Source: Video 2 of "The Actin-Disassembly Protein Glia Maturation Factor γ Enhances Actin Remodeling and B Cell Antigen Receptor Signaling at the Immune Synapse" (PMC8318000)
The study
The authors use siRNA to lower GMFγ, a protein that releases Arp2/3 complex-nucleated actin filaments from branched networks, in human B cell lines, and test what it does in actin remodelling, cell spreading and B cell antigen receptor signalling.

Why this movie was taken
It is the GMFγ siRNA condition of a pair; the other movie shows a control siRNA cell. Raji D1.3 B cells were co-transfected with GMFγ siRNA and F-tractin-GFP, which binds F-actin (greyscale, brighter where there is more F-actin). Cells were put on glass coated with anti-IgM antibody, left to spread for 5 min, then filmed at the cell-glass contact site by TIRF microscopy at 37°C, one frame every 2 s for 15 min. Single panel. The printed clock (min:s) starts at 00:00, about 5 min after plating. The scale bar length is not stated for the movie (5 µm in the matching figure stills).

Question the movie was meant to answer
How do F-actin structures at the cell periphery behave over time in a cell treated with GMFγ siRNA?

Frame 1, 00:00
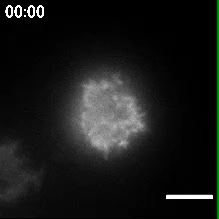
This Raji B cell is reading immobilised anti-IgM as if it were antigen on another cell's surface. In B cells generally, IgM receptor engagement activates Syk and other kinases, then Rac and WAVE, which switch on Arp2/3. Arp2/3 nucleates branched actin that pushes the membrane outward, while filaments flow inward and are disassembled, typically leaving a peripheral F-actin ring around an actin-poor centre. That turnover needs debranching: GMFγ releases filaments from Arp2/3 junctions, freeing Arp2/3 and actin for new networks. The siRNA is meant to lower GMFγ, so the movie asks whether the edge can still build and renew its protrusions; the degree of knockdown in this particular cell cannot be seen.

About 5 min after plating, the cell has adhered but its actin is not organised into a ring. F-tractin reports F-actin across the whole contact, in uneven patches along a ragged margin with a few short spikes, and only slightly dimmer zones inside. If the bar is 5 µm, the contact is roughly 7–9 µm across, so spreading is modest. The soft halo is probably the cell body overhanging the contact. Incomplete spreading or impaired remodelling could both give this picture; one frame cannot separate them, nor show whether the spikes are dynamic.

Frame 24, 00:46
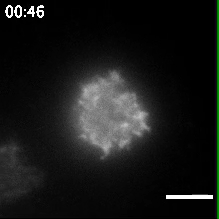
The cell is still assembling and dismantling F-actin at its edge, and its local bursts add up to only slow spreading. Patches at the margin brighten and fade within tens of seconds: one beside the lower spike is strong from about 8 to 30 s and has dispersed by 38 s, and another on the upper left flank peaks near 24 s. The far edge lobes reshape as the patches change, and the contact grows by several per cent, but no ring or cleared centre forms.

Local nucleation, probably by Arp2/3, and filament loss therefore both continue. Residual GMFγ, cofilin or coronin could be doing the disassembly, and patches moving within the TIRF layer could add to the flicker. The lower spike behaves differently, staying in place throughout and only bending at its tip. It may be a bundled, filopodium-like protrusion or a membrane fibre held by anti-IgM. From this one cell, none of this can be assigned to GMFγ loss.

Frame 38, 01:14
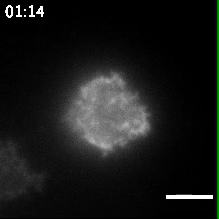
The cell is now linking some of its separate edge patches into longer stretches of F-actin, the first hint of a peripheral band. By 01:10 the lower-left margin, which had carried a small corner protrusion at about 00:56 to 01:00, has become a smoother, continuous bright rim, and the right flank holds a similar curved band at 01:14. Neighbouring nucleation sites have probably merged into one branched network, although the interior remains filled with F-actin and the rim has gaps.

On the left flank, a dim zone reaches beyond the earlier edge from about 01:00. This may be a thin new protrusion with sparse actin, or overhanging membrane settling into the TIRF layer. The opposite flank gains little.

A focus just inside the right margin fades and re-brightens near the same spot, suggesting repeated local assembly rather than steady inward flow. The lower spike, anchored until now, has shortened and dimmed, so it is not a fixed fibre.

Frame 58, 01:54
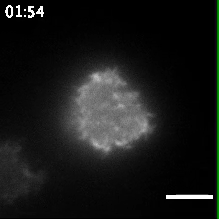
The cell keeps renewing its edge actin in short pieces, and the band that seemed to be forming has not held. The continuous lower-left rim loosens from about 01:28, and by 01:54 the lower margin carries two bright arcs with a gap between them. Local disassembly is probably outpacing the joining of neighbouring networks.

At the top margin, a thin spike stands out at 01:40, and by 01:48 it is replaced by a dense patch at its base, still bright at 01:54. The spike may have collapsed into, or been overtaken by, a branched network. The lower spike re-extends by 01:34 to 01:40, then shortens to a stub, so it cycles rather than simply retracting.

The dim zone on the left flank does not fill with F-actin in this interval, and a sharper edge now lies inside it, favouring overhanging membrane or a failed protrusion. Inside, a pair of foci near the upper right flank persists from 01:28, without clear inward flow. The contact nevertheless keeps creeping outward and is now roughly 10 to 15% larger than at 00:00, with its centre still actin-filled. Patchy, short-lived assembly is thus still enough to drive slow spreading.

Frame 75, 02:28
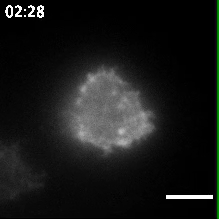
The cell is still recycling F-actin locally while spreading slowly, and its interior is becoming uneven: the centre and left are smoother by 02:28, while distinct foci remain on the right. This could be early central thinning, but F-actin still fills the contact and there is no cleared zone.

The pair of foci near the upper right flank peaks at 02:00 and disperses by 02:12; one spot re-brightens at 02:22, then blurs. Nearer the lower right margin, diffuse patches give way to a compact focus by 02:22 that is still bright at 02:28. These are probably repeated bursts of branched assembly, perhaps at endocytic sites or ventral membrane folds; none moves steadily inward.

At the top margin, the dense patch spreads into a smooth arc by 02:06, then a beaded edge replaces it along the upper left flank. A patch at the lower-left corner persists from 02:00, while the lower spike re-extends at 02:00 and shortens again. The edge gains about 3% in area over this half minute and roughly 15 to 20% since 00:00, so short-lived assembly is producing a slow net advance.

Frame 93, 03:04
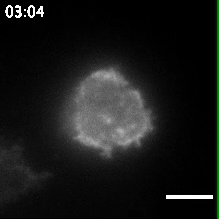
The cell is again gathering its edge F-actin into longer arcs, this time over more of its perimeter. The beads along the upper left flank fade by 02:40, and by 03:04 smooth bands cover the top, the upper right flank and the lower left margin, with notches between them. The upper interior has dimmed relative to this rim since about 02:52, so the pattern is closer to a ring than before. The contact has gained about another 4 to 5%, and is some 20 to 25% larger than at 00:00, so the cell is organising its edge while it spreads slowly. The earlier band's loss warns that this one may not last.

Inside, the upper right foci disperse by about 02:52. The lower right focus dims around 02:40 to 02:46, then re-brightens close to the same place, favouring a site of repeated assembly. A new focus near the centre condenses from a faint patch at 02:52 to 02:58, with no visible track from the edge, suggesting local nucleation or a membrane fold and arguing against simple central clearing. The lower spike persists, broader at its base.

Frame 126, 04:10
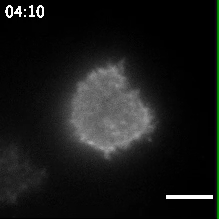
The cell has dispersed most of its interior F-actin foci without clearing its centre, and its broad edge arcs have given way to a thinner, frayed rim. The central focus lasts past 03:16 but is gone by 03:26. The lower right focus flares at 03:26 and fades by 03:48, when another appears nearer the right flank. By 04:00 the interior is nearly even, and only faint spots return by 04:10. That return suggests nucleation continues, probably in weaker bursts. The cell's total F-tractin signal stays nearly constant while the interior dims, so redistribution is a better explanation than loss of the reporter.

At the edge, the right flank pushes out a pointed protrusion at 03:36 to 03:48, then withdraws it by 04:00. A spike emerges beside the top lobe at 03:36 and is prominent again at 04:10, above a deepening notch, so neighbouring edge sectors act independently. The left flank now has a sharper edge, so part of its former dim zone has probably become F-actin-filled contact. Spreading slows here: after steady growth up to about 03:00, the contact gains only a few per cent more.

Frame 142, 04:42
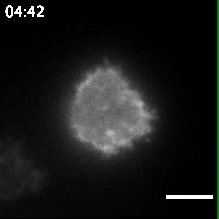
The cell is shifting F-actin assembly between edge sectors and gaining no ground. The spike beside the top lobe withdraws after 04:26, and several short spikes along the top by 04:36 leave only one thin one at 04:42. The adjoining notch shallows, mainly because the top lobe pulls in. The lower spike, still present at 04:26, collapses into a blunt, F-actin-rich lobe.

Along the right flank, an arc strengthens from 04:26 to 04:32 just inside a dimmer fringe, then breaks into patches by 04:42. It may be a network left behind a thin protrusion or compacted by weak inward flow, but no inward travel is clear. A smoother band forms along the upper left flank from 04:36.

Inside, the lower focus fades by 04:20, returns from 04:26 and is strongest at 04:42, still within about half a micrometre of the same spot. This recovery fits repeated local assembly or membrane folding, and argues against delivery by flow from the edge. The centre remains filled with F-actin.

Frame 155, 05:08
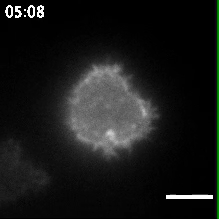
The cell has gathered its edge F-actin into a thin, nearly continuous rim, the closest approach to a ring so far, without clearing its centre. Along the right flank, broad patches give way to a narrow line by 05:00 to 05:04, and one segment then intensifies at 05:08. The upper left band fades around 04:56 and re-forms, so the rim is still being rebuilt locally.

Outside this rim, the cell now carries a dimmer fringe of short spikes at the top, right and bottom. The outer edge at the top and left reaches about 0.2 µm farther, while the dense line on the right and top has not drawn inward. New bundled or sparse protrusions beyond the rim therefore fit better than fibres left by its retreat, and they give the contact a further gain of about 3 to 4%. The lower spike re-extends by 04:56, then broadens into a frayed lobe.

The lower focus stays in place and strengthens, with a tail reaching toward the lower rim from 04:56 to 05:04. Sustained assembly or a membrane fold could explain it. A neighbouring focus nearer the right flank peaks around 04:56 and fades, showing that interior sites differ in lifetime.

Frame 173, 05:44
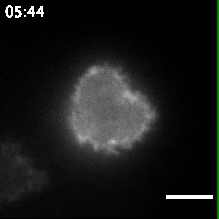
The cell has dismantled its long-lived lower focus and now holds more of its dense F-actin at the edge, around an interior that is nearly even but still filled. The focus shrinks by 05:14, stretches and weakens by 05:20, and breaks into small patches by 05:26 that are gone by 05:32. Even this persistent structure therefore turns over within about 20 s, by disassembly or by a membrane fold flattening. A compact spot at the lower rim from 05:38 lies closer to the edge and is probably a new assembly site.

The upper right flank becomes the most active sector. A small interior focus and an edge patch appear there by 05:38, and by 05:44 a single dense patch fills the deepened notch. They may have merged, or F-actin may have accumulated where the edge drew in.

The right-hand fringe of spikes shortens into a ragged margin, so these are transient protrusions or fibres. The rim persists unevenly, without net spreading.

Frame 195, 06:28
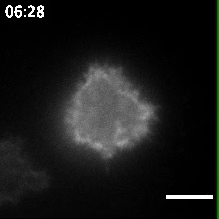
The cell has filled in its upper right notch and is now building a broader, double-layered edge, though the contact still gains little area. The dense patch in the notch disperses by 05:52 as the margin there straightens, so that F-actin may have driven a local protrusion, or the membrane may have re-settled on the glass. By 06:28 a thin F-actin line runs along this flank and under the top lobe, with a dimmer, spiky fringe outside it. A sparser network is probably protruding beyond an older, compacted one, but slight withdrawal of the dense rim would look similar.

Scattered patches cross the lower interior at 06:06. One region on the lower right then condenses into a focus by 06:20 and stretches toward the rim by 06:28, near where the earlier long-lived focus stood. The centre is smoother and slightly dimmer than the edge, yet not cleared.

At the bottom, the cell regrows a lobe from 06:14 and extends a thin, faint spike from it by 06:20, probably a bundled protrusion, so this site keeps cycling.

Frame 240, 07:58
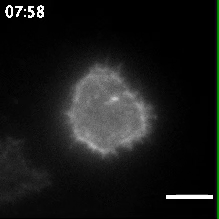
The cell has tightened its broad, double-layered edge into a thin, nearly continuous F-actin rim on a rounder contact, while spreading has stopped and the centre has not cleared. The contact holds its largest area, some 25 to 35% above its starting size, through about 07:28 and is slightly smaller by 07:58. The bottom spike is gone by 06:44 and its lobe flattens by 07:28, leaving mostly short spikes around the perimeter. On the right flank, the dense band at 07:58 lies inside its earlier position while a dim, spiky fringe still reaches about as far out. There, compaction or withdrawal of the older network now seems likelier than new protrusion beyond it.

Inside, the lower right focus shifts or is replaced near the rim by 06:44, and the interior is nearly even by 07:28. Assembly then resumes: lower right patches appear at 07:44 and vanish by 07:58, while a faint upper interior patch, present from about 07:38, brightens in place into a tailed focus. Local nucleation or a membrane fold could produce this, so the cell can still concentrate F-actin rapidly, but here it does so away from an edge that has stopped advancing.

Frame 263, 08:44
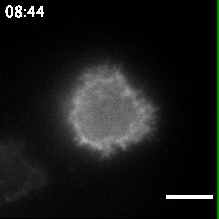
The cell is widening its thin rim into a broad, ragged F-actin band around an evenly dimmer interior, its most ring-like pattern so far, although the centre still holds F-actin. At the top, the inner arc lies farther inward by 08:36 to 08:44, with a sparser, spiky zone outside it. This looks like compaction or slight withdrawal of the older network, although no continuous inward flow can be followed.

The right flank differs: a pointed protrusion forms at its lower corner by 08:20, a dense patch fills its base at 08:28, and by 08:44 F-actin occupies much of the former dim fringe. Branched assembly has probably filled in between spikes there, giving a small local advance, so assembly is not confined to sites away from the edge. The overall contact gains little.

The upper interior focus weakens by 08:06 and is gone by 08:14. Patches then come and go near the right and lower right rim, showing that F-actin turnover remains fast despite the poor spreading.

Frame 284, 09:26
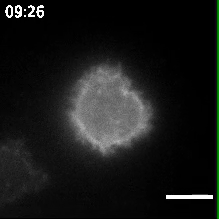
The cell is now losing ground: its contact shrinks by about 4% as the F-actin that filled the right-hand fringe by 08:44 thins and the left side of the rim begins to draw in. By 09:26 a narrow curved line runs along the right flank inside a dim, spiky margin. Along the lower right, an arc sharpens at 08:58 to 09:04, breaks into patches by 09:20, then re-forms by 09:26, so the dense line is rebuilt within seconds.

The lower left band persists throughout, but it is not static. Together with the left flank it moves inward by roughly 0.3 to 0.5 µm, and the outer edge there retreats too. Actomyosin contraction, or inward flow outpacing assembly at the membrane, could explain this; mouse B cells also contract after spreading, with branched actin and myosin II (PMC10715734).

Edge sectors still act independently. The top arc brightens at 09:04 and has dispersed by 09:26, while a thin spike emerges beside it and the upper right notch reopens with a dense patch at its corner.

Inside, small foci near the lower rim appear around 09:04 to 09:12 and fade quickly. The centre stays evenly dim but F-actin-filled.

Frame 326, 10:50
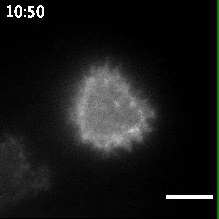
The cell is drawing in its left side while its right side holds, so the contact changes shape and shrinks by about 4%. The dense rim along the left, upper left and lower left moves gradually inward by another 0.2 to 0.3 µm, leaving a dim fringe outside, and by 10:50 it forms a straighter band. Actomyosin contraction or weakened adhesion could do this; the right edge keeps its reach, so the whole cell is not simply sliding.

The notch patch lasts to 09:40 and is gone by 09:54, when that flank straightens and the right flank comes to a point. This point stays as a ragged, spiky lobe to 10:50, probably mixing branched network and bundled spikes, but it adds little area to offset the loss on the left.

Along the lower rim, one dense patch flares at 10:08 and disperses by 10:22, and another lights up farther right at 10:50, briefly making the lower right the strongest sector. Faint foci in the upper right interior at 10:22 weaken, and brighter ones stand nearby at 10:50, again fitting local reassembly over inward delivery. The centre remains F-actin-filled.

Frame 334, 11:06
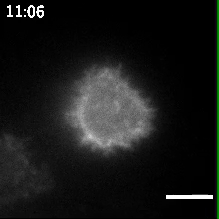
The cell has swung its strongest edge F-actin back to the lower left, so the lower right flare was another local fluctuation and not lasting polarisation. The lower right patch stays bright to about 10:52, stretches along the rim by 10:56 and has largely dispersed by 11:00. Meanwhile the bottom and lower left rim brighten at 10:56 to 10:58, and by 11:06 a dense curved arc runs along the lower left. The order suggests separate nucleation sites switching on and off, perhaps drawing on a shared pool of actin and Arp2/3; no F-actin visibly travels between them.

On the right, the pointed lobe becomes blunter as F-actin fills in along the upper right flank, while a short spiky fringe lengthens on the left. Net area barely changes.

An interior focus fades at 10:52, returns at 10:58 and is a faint streak by 11:06, all near one place. That fits repeated local assembly or a flexing membrane fold better than inward flow, and the centre remains F-actin-filled.

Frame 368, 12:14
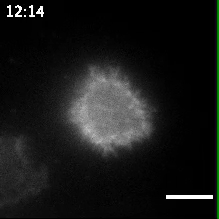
The cell is loosening its sharp left-hand arc into a broad, diffuse F-actin band, while the contact goes on shrinking slowly, by about 4%. By 11:18 the lower left arc extends up the left flank, with a dim fringe outside it. From 11:28 F-actin spreads across that fringe and the sharp line is lost by 11:40. New branched assembly outside the older network, or relaxation of a compacted one, could explain this, but the outer edge there does not advance.

Elsewhere, a bottom patch flares at 11:28 and disperses by 11:40, while a small forked protrusion regrows beneath it and persists. At the top, the dense rim ends up farther inward at 12:14, leaving a spiky fringe, and the right lobe becomes blunter.

Inside, a compact focus left of centre appears by 11:52, holds its place at 12:02 beside new foci on the right, and is gone by 12:14. Its brief, stationary life fits local assembly or a membrane fold, not inward flow. The interior is then nearly even but still F-actin-filled.

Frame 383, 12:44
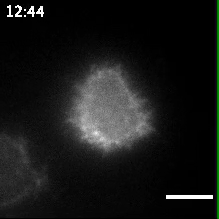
The cell has moved the dense part of its top rim outward while drawing in its upper right flank, so the contact becomes pear-shaped without growing. F-actin fills the spiky fringe at the top by 12:20 and forms a broad patch there through 12:28. By 12:44 this has thinned to a narrow line near the outer margin. Branched assembly has probably filled in between the spikes, followed by disassembly of the F-actin behind, although re-settling membrane could contribute. This sequence runs opposite to the earlier inward shift of the same arc, so that shift was not lasting withdrawal.

The right flank extends spikes at 12:20 to 12:34, but its upper part straightens and narrows by 12:40. The bottom fork shortens to a stub.

At the lower left, the diffuse band condenses into bright foci along the rim by 12:44, probably renewed local nucleation or compaction. Faint interior spots are brief, and the centre remains evenly F-actin-filled.

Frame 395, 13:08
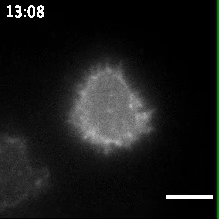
The cell is adding F-actin assembly on its right flank while the lower left rim remains its strongest sector, still without enlarging the contact. The lower left focus dims by 12:52, flares again close to the same place at 12:56, then becomes more diffuse from 13:00, leaving a beaded band that continues along the bottom by 13:08. The bright focus fades, but this band still exceeds the rest of the rim. The return suggests that a nucleation site can fire repeatedly, although a flexing membrane could contribute.

On the right, the cell keeps a spiky lobe whose F-actin changes from scattered spots to a dense patch at 13:08. A notch separates this patch from new foci just above it. Branched assembly has probably filled in between the spikes, as in earlier bursts here, with only a slight change in the lobe's reach.

The top arc brightens at 12:48 and fades by 12:56, so its outward shift brought no further advance. Near the centre, a compact focus at 13:04 is already fainter at 13:08, and the interior otherwise stays evenly F-actin-filled.

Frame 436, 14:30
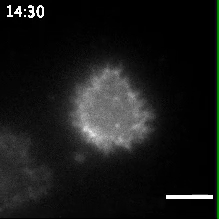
The cell is strengthening F-actin along its lower left rim, which stays the brightest sector throughout, while activity on the right flank fades. The dense right-hand patch breaks up by 13:22. The lower left condenses into a focus by 13:48, remains strong with small fluctuations through 14:16, and by 14:30 is an elongated band brighter than at any earlier point in this interval. Sustained local receptor signalling or adhesion might keep restarting Arp2/3 nucleation there, although compaction of a rim that has been drawn in, or membrane flexing, remains possible.

Other sectors follow their own timing. A patch on the upper left flank appears by 13:36 and fades after 13:48, a thin spike at the top stands out from 13:48 to 14:16 then shortens, and the right lobe's deep notch gives way to a fringe of short spikes.

A lower interior spot, faint at 14:16, is compact by 14:30, with no track from the edge. Nearly 20 min after plating, the contact is only about 5 to 10% larger than at 00:00: the cell did spread, but has since given up most of that gain. Its centre remains F-actin-filled.

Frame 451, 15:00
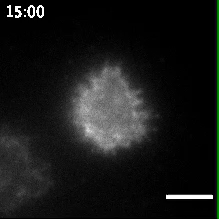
The cell ends the movie still turning over edge F-actin without regaining the area it has lost. The lower left band stays strong to about 14:44, dips by 14:48 to 14:50 and brightens again from 14:54, so this recurrent assembly site is fluctuating, not switching off. The compact lower interior spot is gone by 14:36, and another focus in the upper interior is distinct at 14:56 and blurred by 15:00, again brief and without a track from the edge.

On the right flank, the margin breaks into short, F-actin-rich projections separated by notches, clearest from 14:56. Nucleation there is probably patchy, with the edge drawing in between projections, although bundled spikes could look similar.

Across 15 min, this cell forms transient arcs, spikes and partial rims. It spreads slowly for about 6 min, then draws back over the second half and never clears its centre. That would fit impaired recycling of branched networks after GMFγ depletion, but attributing it to GMFγ needs comparison with control cells and more than one cell per condition.

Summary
This Raji B cell is bound to immobilised anti-IgM. In B cells generally, receptor signalling through Rac and WAVE activates Arp2/3, whose branched F-actin pushes the edge outward; debranching, including by GMFγ, recycles that network. Here F-tractin shows F-actin being assembled and lost throughout, mostly in local bursts lasting seconds to tens of seconds.

At 00:00 the contact is small, ragged and patchy, roughly 43 to 55 µm² depending on where the edge is drawn and if the bar is 5 µm. It spreads slowly, fastest before about 03:00, gains about 25 to 35% by 06:28 to 07:28, then shrinks by nearly a fifth and ends only slightly larger than it began. Arcs join along the rim by 03:04, and a spiky fringe surrounds a denser inner line by 06:28. Partial rims at 05:08 and 07:58 break up or loosen in places. From about 07:30 to 11:30 the dense rim on the left and lower left stays recognisable and creeps inward by about 1 µm, while the right edge holds. By 15:00 the right margin is notched and the brightest F-actin lies at the lower left. The interior becomes smoother but never clears.

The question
Peripheral F-actin in this siRNA-treated cell is dynamic but poorly sustained. Patches, arcs and short spikes appear, merge and disperse, and each edge sector follows its own timing. Local advances are often reversed, as on the right flank between 08:44 and 09:26, and a broad, persistent protrusion never forms.

The control siRNA movie shows a contact already about twice as large at its first frame, with broad F-actin-rich lobes and a dimmer centre, reaching roughly 140 to 165 µm² by 8 to 10 min. Its edge features drift inward at very roughly 0.7 to 1.1 µm/min in the first half, against about 0.1 to 0.3 µm/min here. Reduced inward flow would fit slow renewal of branched networks. The contrast is not complete: the control also carries a spiky fringe and shrinks late, its proportional growth during filming is similar, and the two inward drifts become comparable in the second half. These rates average over many weak features. One cell per condition, with unknown knockdown in this cell, can illustrate an effect of GMFγ but cannot establish it.

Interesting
The lower left rim gains F-actin late and is the strongest sector from about 12:14 to the end, flaring at 12:44, 13:48 and 14:30 and dipping between. It could be a site of lasting receptor signalling or adhesion that restarts Arp2/3, or a network compacted as that side draws in. Confidence is high for the pattern, low for the cause. Two-colour TIRF of F-actin with IgM or Arp2/3, plus CK-666, would test it.

Interior foci last about 20 s on average, a few over a minute, and hardly change their distance from the edge (03:04, 05:08, 14:30). In other B cells Arp2/3 makes interior foci, and only about 3% overlap clathrin-coated pits (PMC6917489), so local Arp2/3 nucleation is the leading guess and membrane folds remain possible. Arp2/3 and clathrin markers with a membrane dye would separate these.

The inward creep of the left rim could be actomyosin contraction. In mouse B cells, contraction after spreading needs N-WASP-driven branched actin, whose foci move centripetally and recruit myosin II (PMC10715734); here the rim moves but the interior foci do not. Confidence in the mechanism is low. Labelled myosin II with para-nitroblebbistatin, in both control and GMFγ siRNA cells, would test this.

